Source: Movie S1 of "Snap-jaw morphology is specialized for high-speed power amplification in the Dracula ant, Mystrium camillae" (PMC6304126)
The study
The authors film mandible strikes of live Mystrium camillae workers with high-speed cameras, and use microCT and finite-element models to compare the mandibles with those of a related biting ant, Stigmatomma pallipes.

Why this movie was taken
It is the representative recording of the loading phase of a strike, also used to check the finite-element model against a live animal. One ant is shown, in a single panel, with the head at the top and the two mandibles pointing down. In the general method, the ant is held by an insect pin waxed to the dorsal surface of the head, and strikes are elicited with gentle puffs of air or by touching the side of a mandible with a pin; which was used here is not stated. Ordinary light imaging, with no fluorescent markers. Filmed at 1000 frames per second through a macro lens; the file's time per frame may differ. No clock or scale bar is visible in the frames supplied. The worker caste is not stated.

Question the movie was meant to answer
How, if at all, do the position and shape of the two mandibles change around the loading phase of a strike, and on what time scale?

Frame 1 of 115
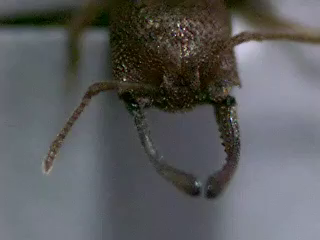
The ant's two long, slender mandibles are hinged at the front corners of the head, and here they reach toward each other in a bowed arch with a narrow gap still visible between their blunt tips. They therefore seem to be poised before loading, not yet braced against each other, although contact out of the focal plane can't be excluded. Each blade is a cuticular lever with no muscle inside it. Closer and opener muscles in the head capsule pull on its base through apodemes, so any change in shaft shape must come from outside forces on the cuticle.

In earlier work on Mystrium, as in snapping termites, the tips are pressed together while the closer muscles contract. The blades then store strain energy, until one slips past the other and strikes far faster than muscle could drive it directly. The movie tests the slow half of that cycle: whether the shafts merely rotate at their hinges or actually bend. The present curvature, with the shaft nearly straight near the base and turning inward toward the tip, is the baseline, and it may be largely the built-in shape. The antennae are held out to the sides, with the flagella clear of the tips; a single frame cannot show whether the ant has been provoked.

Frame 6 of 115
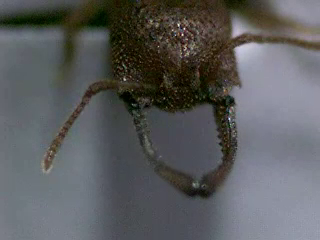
The ant closes the gap between its mandibles and brings the tips together, probably completing the approach that precedes loading. Most of the movement is in the mandible with the visible row of teeth. Its base stays in place while its shaft swings inward, with the tip travelling further than the middle. That is what a nearly rigid lever turning at its hinge would do, probably pulled by its closer muscle. The opposite mandible barely moves. I call it untoothed only because its teeth are not resolved in this view; Mystrium females carry teeth on the mandibles of both sides (PMC3978267).

The gap narrows first, then the tips appear to meet about halfway through the interval, and the toothed shaft slows to less than half its earlier speed. This fits each tip now blocking the other, although focus hides the exact contact. Neither shaft clearly changes its curvature, so there is no visible sign yet of much elastic bending. If playback matches the camera rate, closure took a few milliseconds. With the tips braced, further closer-muscle force could start to bend the cuticle rather than rotate it.

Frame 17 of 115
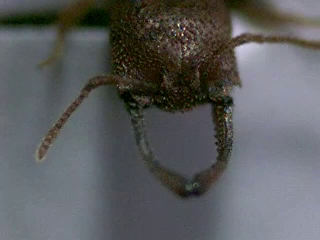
The mandibles now move as a coupled pair. The toothed one keeps swinging inward from its hinge, and the untoothed one, nearly still before, gives way outward. Because the head outline and the mandible bases stay almost in place while the touching tips drift toward the untoothed side, by about three-quarters of a shaft width, this is not a turn of the whole head. The drift is slow at first and faster in the last few frames. Probably the toothed mandible's closer muscle is winning a push through the contact, with the tips settling more closely together.

The untoothed shaft turns outward by a few degrees but keeps the same angle between its shaft and its distal part, so it seems to be rotating back at its hinge like a nearly rigid lever, not yet bending. There is no slip or release. If playback matches the camera rate, this took about 11 ms.

The ant also swings the antenna on the untoothed side outward and backward, and moves a leg behind it, so its activity is not confined to the jaws.

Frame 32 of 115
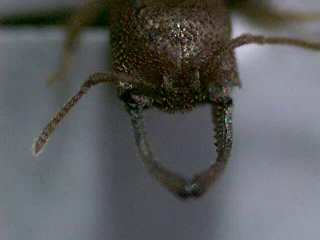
The mandibles stay braced tip against tip, and the sideways push between them runs out and partly reverses. For about the first 5 ms the toothed blade drives the joined tips another quarter of a shaft width toward the untoothed side. The tips then ease back over most of that distance and settle, while the bases and head outline hold still. The untoothed blade, or its elastic resistance, therefore begins to push back, and the two sides approach a balance of forces, with the contact blocking further closure. The closer muscles may now be working almost isometrically, raising force with little movement, but tension can't be seen, and a simple pause would look the same.

The untoothed shaft follows this out-and-back movement and keeps the same bend between its shaft and distal part, so substantial elastic loading is still not demonstrated. Neither tip slips. If playback matches the camera rate, the interval lasts about 15 ms, longer than the initial closure.

Meanwhile the antenna on the untoothed side keeps moving back, then slows, and the leg behind it swings in toward the head, so the jaws settle while the ant is otherwise active.

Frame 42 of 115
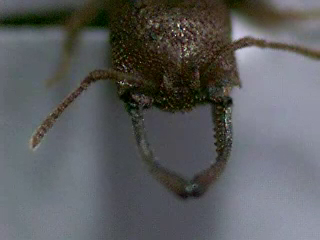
The ant keeps its mandibles braced, and the near-balance reached before continues with hardly any change: the bases, toothed shaft and touching tips stay in place to within the small variation between frames, with no slip. The untoothed shaft edges inward by only a small fraction of its width. If playback matches the camera rate, the tips have now been nearly still for about 15 ms. That fits closer muscles contracting against a blocked joint, but steady low tension would look the same. The bend of the untoothed blade is still what it was when the tips met, so any bending from a rise in muscle force is too small to see here.

The main movement is in the antenna on the toothed side, whose flagellum swings steadily forward, toward the level of the mandibles, while the opposite antenna drifts slightly outward. Insect flagella have no muscles of their own, so muscles in the scape probably turn the flagellum and muscles in the head reposition the scape. This could be sensory scanning or a response to disturbance; no stimulus is visible.

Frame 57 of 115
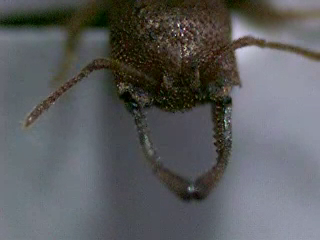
The balance between the mandibles turns over, and the ant is probably starting to strain them visibly. The untoothed blade, which had been pushed outward, now swings inward from its base and carries the joined tips about a quarter of a shaft width back toward the toothed side, mostly in the first 8 ms. The sideways shift then stops, and both bases turn slightly further inward while the tips stay in contact without slipping. The tips also advance away from the head, by about 2% of the distance from hinge to tip.

The untoothed blade straightens as it does this: the angle between its shaft and its distal part opens from about 35° to 27°. A rigid lever turning at its hinge would keep that angle. Closer-muscle force therefore probably bends the cuticle against the blocked tip and stores energy. However, highlights along both shafts also shift, so some roll about the long axis may contribute, and bending is favoured rather than proven. If playback matches the camera rate, this took about 15 ms.

The antenna on the untoothed side swings outward and back, and the leg behind it edges toward the head. The other antenna reaches its most forward position around the middle of the interval, then nearly stops.

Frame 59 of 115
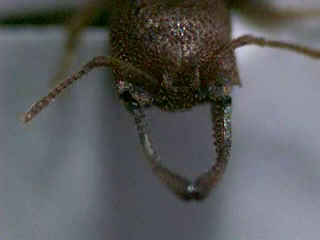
The ant holds its mandibles loaded against each other, and in about 2 ms, if playback matches the camera rate, the arch formed just before shows no further measurable change. The tips stay face to face without slipping, and the bases and distal curves keep their places. The shape change is therefore at least briefly maintained, as expected if the closer muscles keep pulling against the blocked tips. Whether their force is still rising can't be seen, and 2 ms is short compared with the slow changes so far.

The highlight along the toothed shaft shifts and weakens slightly while its outline hardly moves. This may be a trace of roll about the long axis, so roll remains a partial alternative to pure bending.

The ant continues to swing the antenna on the untoothed side slightly outward and back, and the other antenna edges back too. The small antennal movements alongside a still jaw suggest that the hold is specific to the mandibles.

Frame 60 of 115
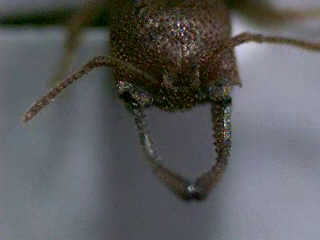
The ant keeps its mandibles braced while one antenna moves independently. The bases, shafts and face-to-face tips show no measurable change in this single frame, so the arch formed earlier is still maintained, with no slip or release. That fits continued closer-muscle pull against the blocked tips, but one frame cannot show whether the force is rising or steady, or help separate bending from roll.

The antenna on the toothed side swings backward, with its elbow and flagellum shifting together and the visible outer part of the flagellum moving by about its own width. Muscles in the head are therefore probably moving the scape and carrying the flagellum with it. The opposite antenna hardly moves. Because the head outline stays put, the swing is not a whole-head jolt, although its cause is unknown. At camera rate this would be a brisk 1 ms step, but the file's frame may represent a longer time.

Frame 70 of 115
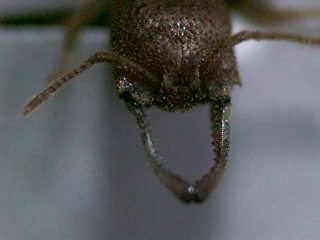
The ant is probably still loading its mandibles, slowly and without a release. Both shafts lean inward from their bases at nearly the same pace, each by about a seventh of a shaft width, and the joined tips creep away from the head by about 2% of the hinge-to-tip distance with no sideways drift. The arch therefore becomes longer and narrower, and the bend of the untoothed blade opens a few degrees more.

A rigid pair turning together would shift sideways but keep each blade's shape. The symmetric narrowing and straightening fit closer muscles on both sides driving the bases against blocked tips, so that the cuticle flexes and stores more energy. Some roll of each blade could still contribute. The unchanged shape at frames 59–60 was thus a short sample of a slow process, not its end point. This step took about 10 ms if playback matches the camera rate.

Both antennae also swing slightly backward, carrying their flagella away from the level of the tips; whether this prepares for a strike is unknown.

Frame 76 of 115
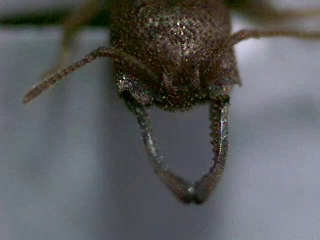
The ant goes on loading its mandibles at about the same slow pace as before. Over about 6 ms at camera rate both shafts edge further inward, each by less than a tenth of a shaft width or so, and the joined tips advance from the head by about the same amount without drifting to either side. No single frame shows this, but the trend is clear across the interval and equal on the two sides, as expected if both closer muscles keep forcing the bases inward against blocked tips. The teeth stand out slightly more near the toothed hinge, so some roll about the long axis probably goes with the flexing.

Both antennae continue to swing backward, smoothly and in the same direction, with each flagellum moving away from the level of the jaws while the head barely moves. Muscles of the head and scapes probably drive this. Drawing the antennae back could keep them clear of a strike, but it could also be a response to disturbance.

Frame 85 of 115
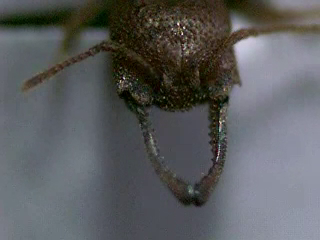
The ant keeps adding strain to its mandibles, and the slow loading runs on without a break. The touching tips creep a little farther from the head with no sideways drift, and both shafts edge inward by about a tenth of a shaft width, so the arch becomes longer and narrower. The head corners hold nearly still, and the tips do not slip.

A rigid blade turning on a fixed hinge cannot lengthen the distance from hinge to tip. That small lengthening therefore fits flexing of the cuticle, as the closer muscles drive the bases inward against the blocked tips; the bend of the untoothed blade continues to open. Roll or tilt could also change the apparent length, and roll probably contributes: the teeth show more fully along the toothed shaft and its highlight shifts. The change is gradual, over about 9 ms at camera rate.

Both antennae keep swinging backward, scapes and flagella together, alongside the steady loading. That is compatible with preparation for a strike, but also with a separate response to disturbance.

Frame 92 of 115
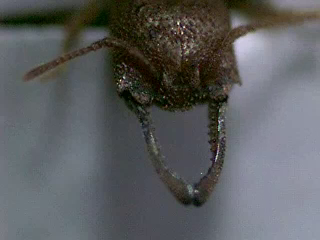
The ant continues to load its mandibles slowly. Both shafts move inward by about another tenth of a shaft width, and the joined tips advance from the head by slightly less, without slipping. The untoothed blade is now clearly straighter than when the tips met, its bend reduced to less than half of what it was. Closer muscles on both sides are therefore probably still flexing the cuticle against the blocked tips. At camera rate this took about 7 ms.

Part of the change is movement in depth. Surface detail on the outer parts of both blades, blurred earlier, becomes sharper, and highlights on the toothed shaft and at the tips shift. The blades are probably tilting or rolling toward the plane of focus, which would lengthen and straighten the arch in this view even without bending, so the amount of flexure is uncertain.

Both antennae continue their smooth backward swing, scapes included, while the head stays nearly fixed. The retraction and the loading now advance together, which suits preparation for a strike but does not prove that the two are coupled.

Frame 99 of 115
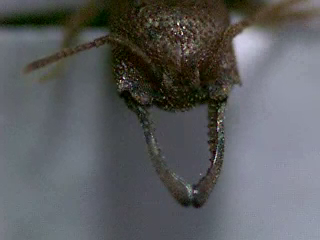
The ant's loading slows and becomes uneven. The tips advance from the head at only about a third of the earlier rate, and the untoothed shaft almost stops, while the toothed shaft keeps edging inward as before. The joined tips therefore begin to drift toward the untoothed side again, by less than a tenth of a shaft width. The tips do not slip. Probably the toothed side's closer muscle is again gaining on its opponent, or the untoothed blade has come close to as much flexure as its muscle can add. This took about 7 ms at camera rate, far slower than a spring-driven release would be expected to be.

The outer part of the untoothed blade keeps coming into sharper focus, and a highlight spreads along its inner edge, so tilt or roll accounts for part of what is seen.

Both antennae keep swinging backward, probably driven by muscles of the head and scapes. That keeps them clear of the jaws, but a link to the strike remains unproven.

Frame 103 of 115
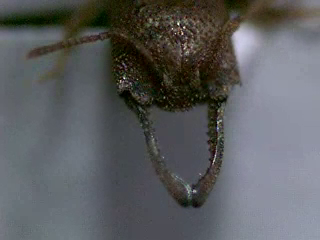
The ant keeps its mandibles braced and probably near full load. Over about 4 ms at camera rate the tips stay face to face without slipping and advance no further from the head. The untoothed shaft has stopped moving inward, while the toothed shaft still edges in by a very small amount. The slow lengthening of the arch has therefore come to an end, with the toothed blade still pressing gently toward its partner. The highlight along the inner edge of the untoothed blade near its tip stays distinct while the outline hardly changes, so the tips' seating may be shifting slightly, but no slip can be seen. The closer muscles are probably holding force against the blocked tips, though tension can't be seen.

Both antennae swing steadily further back. The untoothed-side flagellum lifts by more than its own width, and the opposite antenna's visible part draws back beside the head. Head and scape muscles probably drive this, and it goes on while the jaws are almost still.

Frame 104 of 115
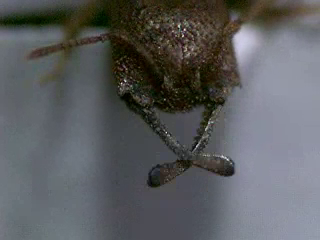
The ant releases the strike: the braced tips lose their hold and both mandibles sweep inward past each other, leaving the blades crossed within one frame, at most about 1 ms at camera rate. Each shaft has turned inward by roughly 25–30° and each tip lies several blade widths across the midline, with the untoothed blade apparently in front. Sliding contact probably served as the latch, but the slip itself, and which blade led, fall between frames. In another recorded strike of this species, filmed at 480,000 frames per second, the crossing takes roughly 30 µs if each file frame is one camera frame.

About 100 ms of braced contact precedes this step, a contrast that fits slow closer-muscle work stored in cuticle and returned as recoil. The bend of the untoothed blade becomes slightly sharper again but stays below its value at first contact. That fits partial recovery from a shaft straightened by outward tip force, although roll and tilt contribute to the view.

The whole head also jumps forward in the same frame by about a sixth of a shaft width, undoing a slow retreat that had built up during loading, while the background stays still. This is far too little to explain the crossing; it could be a reaction to the blades swinging back toward the head, or the end of a backward pull. The antennae barely move.

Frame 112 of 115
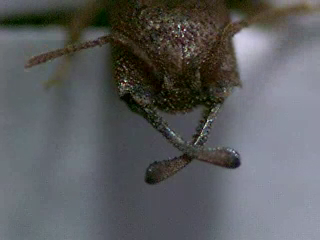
The ant's mandibles finish their closing swing: after crossing within about 1 ms, they creep a little further, mostly over about 3 ms at camera rate, then nearly stop. Each tip moves slightly outward past the midline and back toward the head, the untoothed blade's tip more so, by about half a shaft width. With the hinges and head outline almost fixed, this fits slowing inward rotation. The strain energy is probably spent, leaving closer-muscle pull against friction, joint limits or contact between the crossed blades. No rebound is visible, but in another strike of this species filmed at 480,000 frames per second the crossed blades swing back and forth several times within far less than a millisecond, so any such rebound would be over between frames here. The opener muscles have not yet reset the jaws.

Neither shaft clearly changes shape, so most elastic recovery was probably over by the first crossed frame.

The antennae now reverse. The untoothed-side flagellum moves back by about its own width, then swings forward from about 3 ms after release, and the other antenna also starts to lower. This strengthens the idea that retraction was tied to the strike, perhaps protecting the antennae. In soldiers of a snapping termite the antennae likewise turn rearward about 48 ms before the snap (PMC7289866). So short a delay to the return leaves little time for a reflex, so a shared motor command is possible, as is coincidence.

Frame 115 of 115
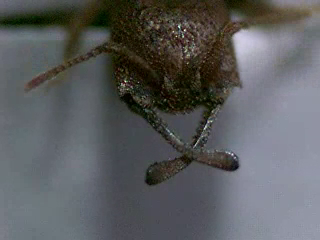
The ant keeps its mandibles crossed after the strike, and the untoothed blade begins a slight return. Over about 3 ms at camera rate, its tip eases away from the head by a small fraction of its width, reversing its earlier creep, while the toothed blade and both hinges stay nearly put. This could be waning closer-muscle pull or a slow elastic settling, though roll could look similar. It is far from an active reset, which would have to uncross the blades.

The antennae return much faster. The untoothed-side flagellum sweeps forward by about twice its width, slowing a little, with its scape lowering too; the other antenna also swings forward. Head and scape muscles probably drive this return, which strengthens the link between retraction and strike without proving it.

Overall, about 100 ms of braced contact began with a sideways contest between the blades, then brought about 50 ms of steady narrowing and lengthening that slowed in the last 10 ms, best explained by bending plus some roll and tilt, before release within about 1 ms. That contrast supports elastic storage with the tip contact as latch.

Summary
The ant's mandibles work as spring and latch together: closer muscles in the head drive the blade bases inward while the opposed tips block closure, so force strains the cuticle until the tips slip. Times assume one file frame per millisecond. The tips met within about 5 ms (frames 1–6). The toothed blade then pushed the other outward until about frame 21; the tips eased partly back and held nearly still to frame 42. The untoothed blade then pushed them back toward the toothed side (42–50). From about frame 50 to 92 both bases turned inward at a steady, nearly equal pace, and the arch became longer and narrower. This slowed in the last 10 ms, as the tips drifted slightly toward the untoothed side. By frame 104 the blades had crossed, so release took at most about 1 ms after about 100 ms of contact, and the head jumped slightly forward. The blades crept further, nearly stopped by frame 112, and remained crossed at frame 115. "Untoothed" describes only this view. Muscle force and stored energy were not measured; slow strain followed by fast recoil is the best reading.

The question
The movie answers this partly. Position change is clear: the tips meet (1–6), shift toward the untoothed side (6–21), partly back, then toward the toothed side (42–50), move away from the head as the arch narrows (42–99), and finally cross (103–104). Shape change during loading is well supported: between frames 42 and 103 the arch grew about a tenth longer and a fifth narrower, and the untoothed blade's bend opened from about 35° to 15°, then sharpened only slightly after release. However, the outer blades also came into sharper focus during loading, so roll or tilt contributes and the amount of bending is uncertain. Contact lasts about 100 ms, with visible shape change in the last 60 ms; release takes no more than about 1 ms, too fast to resolve here.

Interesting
1. The untoothed-side antenna moves back from about frame 8; the other swings forward until about frame 50, then back, clearly from about frame 57, and both begin to return within a few milliseconds after release. In snapping termite soldiers the antennae turn rearward about 48 ms before the snap (PMC7289866), close to the 44–54 ms here for the toothed-side antenna. This could protect them or reflect a shared motor command. The timing is clear, the link moderately likely. Film many spontaneous and provoked strikes, and record antennal and mandibular muscles together.

2. The blade that gains ground alternates: toothed first (to frame 21), untoothed at 42–50, toothed again, weakly, just before release. The two closer muscles may be recruited at different times, and a final imbalance may start the slip. The first two shifts are certain, the last is small, and the trigger role is a guess. Record both closer muscles, and compare sides across repeated strikes.

3. The blades come into focus and their highlights shift during loading, so they probably roll or tilt as well as bend. That may store energy in torsion or help the tips slip past each other. The movement in depth is likely, its function a guess. Use two synchronised cameras with marked blades.

